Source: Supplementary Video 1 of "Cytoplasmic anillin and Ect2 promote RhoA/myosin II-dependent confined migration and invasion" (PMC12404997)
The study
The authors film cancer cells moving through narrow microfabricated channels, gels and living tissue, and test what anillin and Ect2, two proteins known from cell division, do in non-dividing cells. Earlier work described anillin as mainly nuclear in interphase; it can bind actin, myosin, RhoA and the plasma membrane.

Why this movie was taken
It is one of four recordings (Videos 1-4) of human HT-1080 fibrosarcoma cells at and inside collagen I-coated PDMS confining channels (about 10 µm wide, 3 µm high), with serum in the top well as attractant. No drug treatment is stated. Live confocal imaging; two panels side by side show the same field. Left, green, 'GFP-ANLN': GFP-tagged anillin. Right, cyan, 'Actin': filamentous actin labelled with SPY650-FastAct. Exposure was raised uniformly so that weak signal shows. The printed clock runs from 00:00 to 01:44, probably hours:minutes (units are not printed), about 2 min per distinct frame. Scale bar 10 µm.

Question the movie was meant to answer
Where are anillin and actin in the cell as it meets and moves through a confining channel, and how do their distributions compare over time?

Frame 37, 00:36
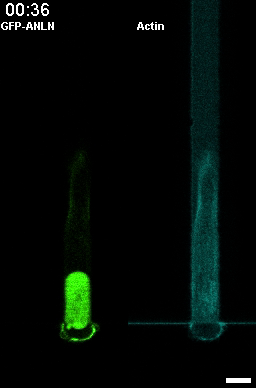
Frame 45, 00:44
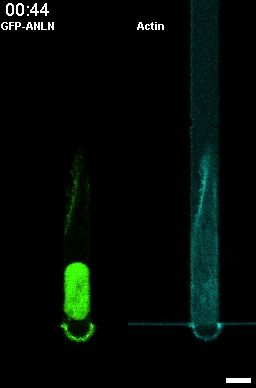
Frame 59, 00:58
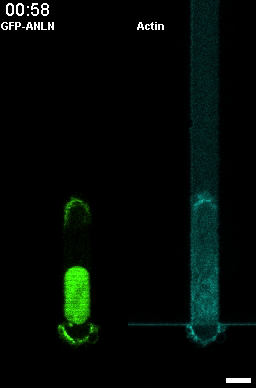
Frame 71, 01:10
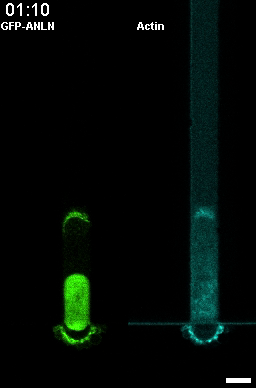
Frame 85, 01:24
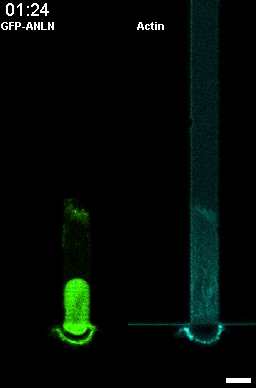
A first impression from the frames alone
A second cortical anillin pool builds at the front during retraction and breaks up on re-extension, while the rear pool persists. Seen: the front carries only faint anillin while extending. Anillin then brightens along the withdrawing edge from about 00:38, forms a rounded cap with actin by 00:58, and fragments and dims as the front bulges out again from about 01:20. The outer cap stays anillin-rich for almost all of this time. Established: anillin can bind RhoA, actin, myosin and membrane, and in interphase it is described as mainly nuclear. Inference: a non-dividing cell can add and remove an anillin cortex at one pole within about 10-20 min, independently of the other pole. Anillin would then report the local cortical state (contractile, detached or curved) and not a fixed rear identity.

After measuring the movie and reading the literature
Front anillin rises as the front retracts
In three filmed cancer cells in narrow channels, the division protein anillin gathered at the front when the front pulled back, and in two of them it thinned out again when the front pushed forward.

What was not tested comes first: the cause. These movies carry no membrane marker, myosin or RhoA signal, and no perturbation during a front retraction.

The observation itself holds. In Video 1 the front carries little anillin while extending (20-25), brightens along the withdrawing edge from 38 min, is a cap by 56-60 min, peaks at 113 near 70 min and is back at 20-26 by 98-104 min after re-extension. Diffuse anillin is flat during build-up, so focus, bleaching or display do not explain it. The rear cap persists. Whether the poles are independent is unsettled: rear peak against front gives rho 0.07, rear sum 0.43, and a poorer edge measure -0.80.

In Video 1 anillin ahead of the nucleus rises only from 31 to 37 while the front 12 um rises fourfold and the forward cell shortens by 40%. In this one cell, then, the cap looks mostly like concentration of anillin already there.

The rise repeats in Videos 3 and 4: 3 of 3 cells with measured front retractions, 7 of 9 events, and clearly beyond cytosolic mCherry in 6 of 8. Shift ranks are 1/145 and 1/101; Video 1 alone gives only 4/37. The clearing is weaker: 2 of 3 cells, and 4 of 9 events in the window just after. Video 3's cap lasts for hours with its front nearly still. Video 2, entering steadily, has no front cap while its tip is in view.

The best explanation is an actin-bound anillin cortex concentrated by front retraction and dispersed by re-extension (about 65%). Folded membrane is a serious rival, since mCherry excludes thickness, not folding. Nuclear rupture is an unlikely trigger in Video 1 but may have fed Video 3. The reader's 'local cortical state, not fixed rear identity' is partly supported: a rear-only marker is excluded in these cells, but contractile, detached and curved states were not separated.

The source paper reports anillin at both poles, calls it dynamic, and plots anillin with actin on the retracting rear of what looks like this cell. In the parts opened, it does not couple front anillin to front retraction; several Extended Data figures, including the mechanism scheme, were not opened. Abstracts on Rho in protrusion-retraction cycles make the behaviour expected. This is a modest new case of a known kind. Anillin outlasting actin is seen in 2 of 3 cells and contradicted by Video 4.

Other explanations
(a) Folded or compacted membrane carrying anillin: about 35-40% as a large contributor. For: conserved forward total, crumpled blebbed edge. Against: anillin/actin rises 0.4 -> 1.6 in Video 1, which folding of one cortex would not give by itself. mCherry excludes cytosol thickness only, not folding.
(b) Nuclear rupture releasing anillin: about 15% as trigger in Video 1. For: a small nuclear bulge from about 36-44 min; the paper shows rupture raises front anillin. Against: cytoplasmic anillin 5-7 at onset with no rise. Video 1 has no NLS marker and its nucleus is partly saturated. In Video 3 mCherry had leaked by 38 min, so rupture may have fed that cap. In Video 4 the nucleus still looks brighter than the cytoplasm in mCherry during several events, by eye, not measured.
(c) RhoA-driven fresh recruitment: about 30% as part of the cause; not tested in time. Raised front RhoA is shown only at single times.
(d) Drift, bleaching, display scaling: under 5%.
(e) Anillin as a rear-only marker: rejected in these cells; the front gains a cap in 3 of 3.

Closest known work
Nearest opened: PMC12404997 (source, passages): same cells; anillin at both poles; anillin and actin co-fluctuate during REAR retraction. Left as new: the same coupling at the FRONT (3 cells, 7 of 9 events), its reversal in 2 of 3 cells, and near-conservation of the forward pool (1 cell).
PMC10802709 (preprint, passages opened): same study, edges 'dynamic over time'; no front retraction analysis in those passages.
Abstracts only: PMC10724141 (Rho active during retraction, Rac during protrusion); PMC8942371 (high RhoA-GTP precedes retractions); PMC7380942 (front Rac1/Rho oscillation with persistent rear RhoA); PMC6863396 (Ect2-RhoA rear retraction); PMC6063732 (ring myosin and anillin rise as cortex is compressed in division); PMC4632591 (bleb retraction model).
Memory lead, not found and not tested: anillin in the cortex of retracting blebs.

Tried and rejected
Duplicate time points removed. Anillin level against zero-lag retraction in Video 1: rho 0.43; a 14 min lag fits better (0.93) but from one event and chosen after scanning lags, so not used as evidence. d(actin)/dt against retraction in Video 1: rho -0.04 (rank 20/37). Using the actin-derived front: rho 0.77, rank 5/37. Video 3: anillin level against lagged velocity stays at about 0.25, weak. First rear measures sampled the wrong row (NaN); the next, outermost-edge rays, was confounded by blebs and nucleus; the masked sum replaced it, and they disagree. A trade-off between poles is not established. Video 2 front after about 24 min discarded (tip out of window). Video 4 after about 212 min excluded (front at image edge). Missing: rear and forward totals in Videos 3 and 4, NLS ratio in Video 4, measurement of Videos 5 and 6; no calls remain.

